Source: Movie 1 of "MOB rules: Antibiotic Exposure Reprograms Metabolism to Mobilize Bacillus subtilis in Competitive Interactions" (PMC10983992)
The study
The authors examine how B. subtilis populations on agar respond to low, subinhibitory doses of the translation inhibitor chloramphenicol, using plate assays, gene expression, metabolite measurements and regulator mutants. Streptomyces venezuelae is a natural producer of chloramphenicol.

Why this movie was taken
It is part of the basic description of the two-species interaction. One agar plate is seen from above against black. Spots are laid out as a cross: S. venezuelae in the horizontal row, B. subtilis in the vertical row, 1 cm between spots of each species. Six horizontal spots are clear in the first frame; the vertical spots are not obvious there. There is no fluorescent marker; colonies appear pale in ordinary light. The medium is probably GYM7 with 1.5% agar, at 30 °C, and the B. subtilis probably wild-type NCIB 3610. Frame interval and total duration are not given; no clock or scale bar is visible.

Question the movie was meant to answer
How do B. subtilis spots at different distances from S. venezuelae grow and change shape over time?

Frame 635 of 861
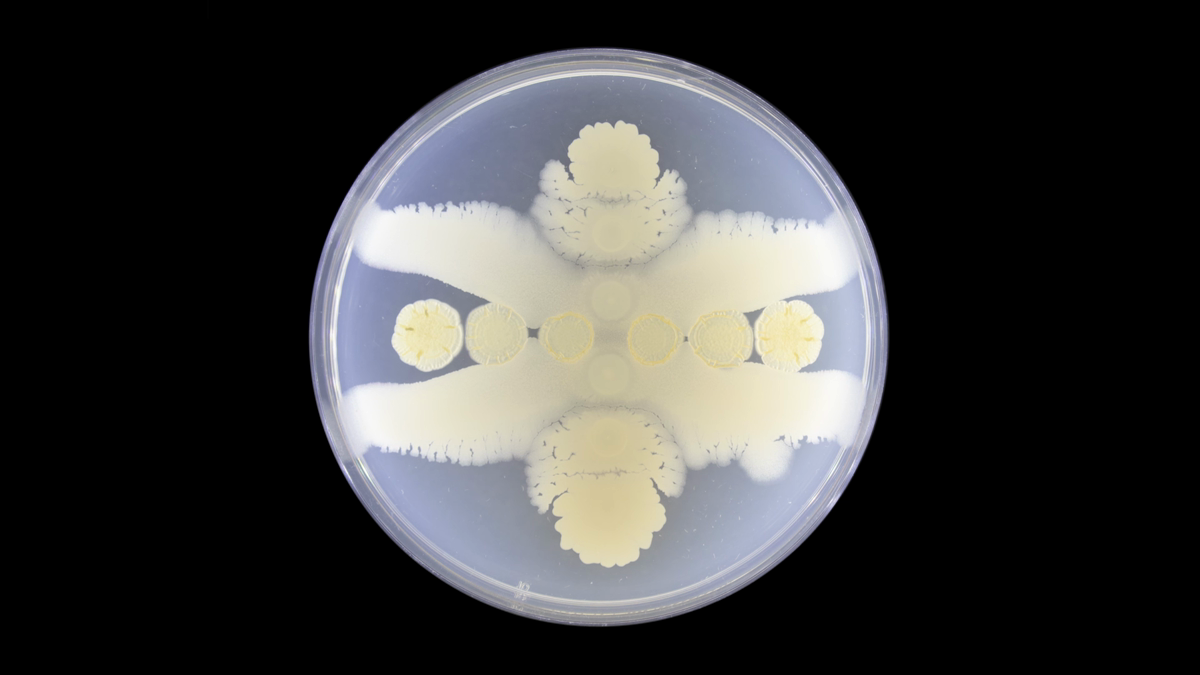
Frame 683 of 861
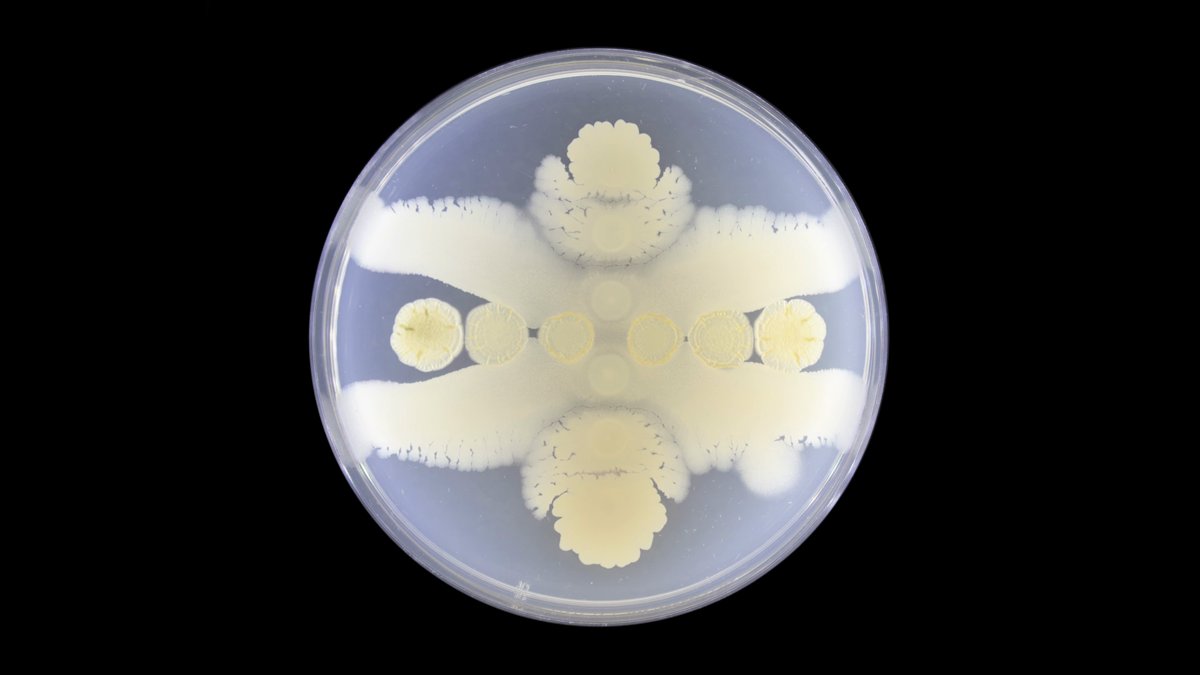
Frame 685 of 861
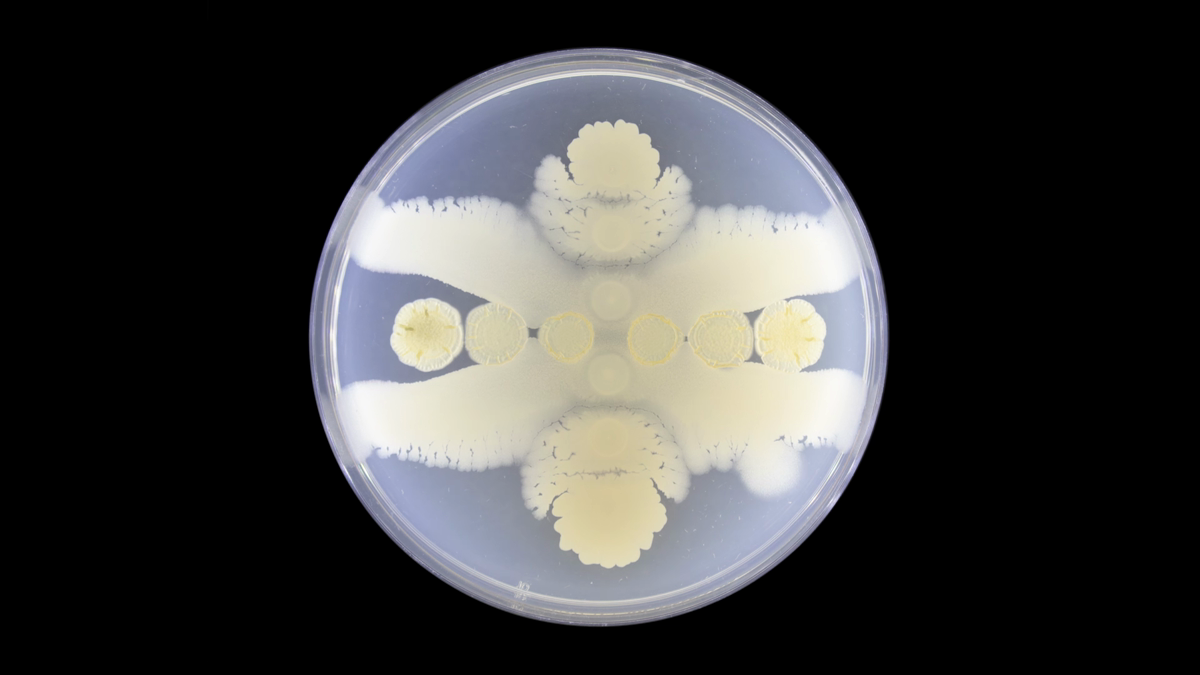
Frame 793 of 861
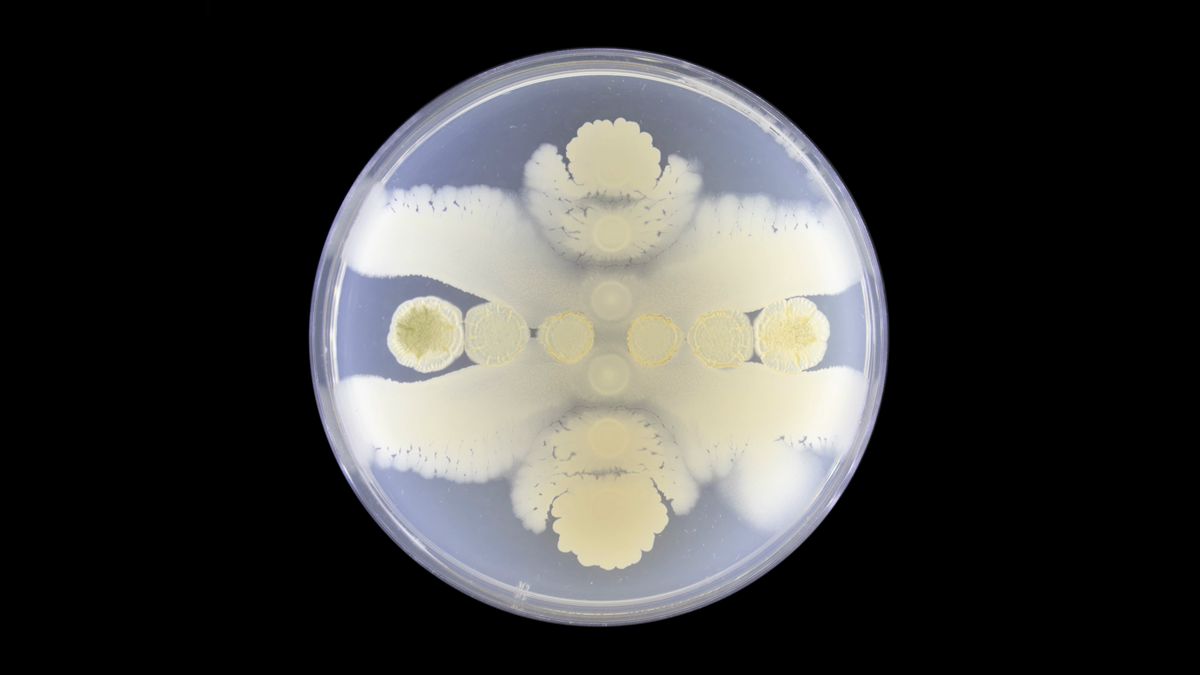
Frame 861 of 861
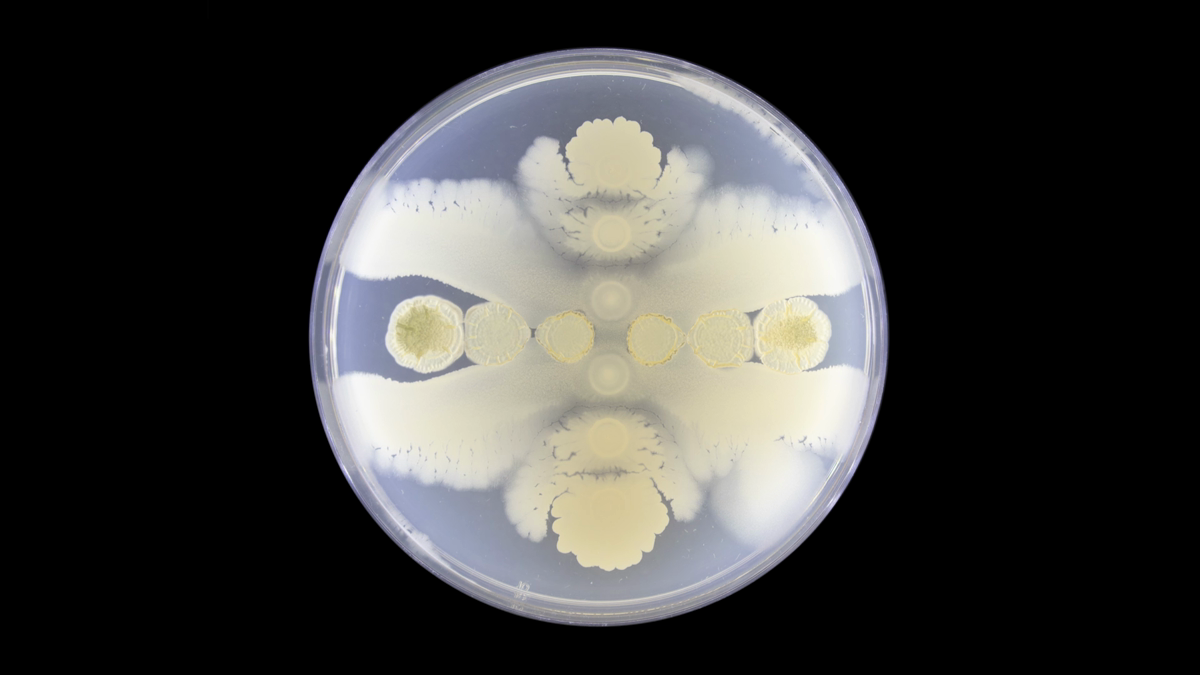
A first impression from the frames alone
Old, slow fronts restart as thin hazy spreading late in the movie. Seen: after hundreds of frames of clefted, slow growth, a hazy tuft appears on the second colony's shoulder (by about frame 762) and a feathery fringe then runs ahead of old fingers on the neighbouring inner flank. These fronts go from fingered to sheet-like, the reverse of the expected ageing. Inference: a sliding cue reaching these cells late, such as drug or surfactant diffusing outward or released by the neighbour, or fresh surface fluid. Several independent mutations close together seem less likely. Most of the late outgrowths, including the fan, lie on the same half of the plate, which points to a shared local condition such as moisture or tilt.

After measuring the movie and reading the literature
One colony edge speeds up late; another thins
Late in the film one of four matching colony shoulders throws out a thin, hazy patch that spreads about twice as fast as before, perhaps a new variant arising at one spot, while one nearby edge becomes thin and feathery without speeding up; the cause of neither was tested.

No test of cause could be run: nothing was picked, sequenced or replicated, and neither drug nor moisture was measured. What follows separates what was counted from what is guessed.

B. subtilis spots nearest Streptomyces slide out as sheets, while farther ones grow as lobed, clefted colonies. The first reader saw a tuft and a fringe late at upper right and proposed that old fronts restart under a late cue.

Both structures are real, attached to colonies and not frame jumps. 'Restart' is wrong, because the fronts had been advancing steadily. They also differ from each other.

The tuft occurs on 1 of 4 second-colony shoulders. It appears in one notch at about frame 741-765 and overtakes neighbouring directions in turn. Area gained per front length rises 1.88-fold, while the other three shoulders stay at 0.86-1.02. I first took a good circular fit as proof of a point source. A control defeated that: all 4 lobes fit a circle better than a line. The late start, doubled speed and hazy texture remain distinctive.

The fringe occurs on 1 of 3 scorable flanks: 18 of 19 columns widen late, against 1 of 19 and 3 of 17. That flank does not speed up by area rate, 1.01-fold, and its dense edge slows. It thins rather than surges. Onset is early at the rim end, beside growth creeping along the wall, but also at the inner end, so a simple wave from the rim does not fit.

A diffusing drug cue should reach mirror-image fronts alike, yet 3 of 4 shoulders and 2 of 3 flanks do not respond. For the tuft I favour a heritable fast variant, about 55%. In its support, the source paper's codY or abrB deletions slide without drug, and 1 of 1 no-drug colony in media-2 has a faster sector, 0.178 against a maximum of 0.130 px per frame in windows elsewhere. That sector is earlier and less hazy, so it is an analogy, not a repeat. Against it, tuft, fan and rim growth on one plate is a lot for rare mutation, and a droplet or wet patch could do the same. For the fringe, local wetness leads at about 40%.

The source paper's only coculture figure is a 24 h still, and the passages read do not mention these events. The nearest paper opened, PMC13228054, isolates mutant edge outgrowths from B. subtilis macrocolonies. What is left as new is one unsequenced example beside Streptomyces and one thinned flank.

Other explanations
A. Late drug cue diffusing from Streptomyces. For: the known inducer is diffusible. Against: 3 of 4 mirror-placed shoulders and 2 of 3 flanks do not respond. Tuft about 10%, fringe about 15%. Drug was not measured.
B. Surface fluid or a droplet at the notch. For: hazy sheet, right-sided bias, rim spread, small marks on the agar near the notch. Against: orderly growth at a sustained rate for about 100 frames. Tuft about 25%; it is the leading fringe reading.
C. Surfactant or other signal from the adjacent colony. For: fringe also starts early at its inner end. Against: the matching left junction has one late column only. Tuft about 7%, fringe about 20%.
D. Fast cells travelling along the wall and seeding the flank. For: outer-end onset beside wall growth. Against: inner end early, no separate foci resolved. Fringe about 20%.
E. Imaging artefact. Against: haze is attached to colonies, grows monotonically, agar marks stay sharp. Below 5%.

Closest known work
Nearest: PMC13228054 (opened), peripheral outgrowths on B. subtilis macrocolonies after about 48 h at 30 C, isolated and traced to regulatory mutations such as swrA and comP. Same: late focal edge outgrowth outpacing its parent. Differs: LB, other strains, mainly the spsM::kan background, wild type without outgrowths, no competitor. Left as new: only a single unsequenced example in a Streptomyces venezuelae coculture, plus one thinned flank of unknown cause.
PMC4672918 (opened): same laboratory, spontaneous yfiJK mutants spread near Streptomyces Mg1; selected for resistance to lysis.
PMC5821984 (opened): same cross assay with a 72 h movie, sliding toward then away from S. venezuelae; no late sectors in passages read, movie not viewed.
PMC10578586 (opened): evolution of faster-spreading B. subtilis (ricT, rny, lexA).
PMC4616241 (abstract only): water-tension barrier and sudden spreading.

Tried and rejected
Circle-versus-line fit as proof of a point origin: withdrawn, because 4 of 4 lobes, including three ordinary ones, prefer a circle. Outer upper-right ray corrupted by the rim. Smoothed speed map inflated in the last window everywhere, replaced by area rate. Junction columns (x=400, UL 200-210, LL 200-210) and the lower-right flank under the fan's halo not read as fringe. Wrong centre for the media-2 colony, redone. Restart after stalling: rejected, no stall. One shared cause for tuft and fringe: not supported, since the tuft speeds up 1.88-fold and the fringed flank 1.01-fold.

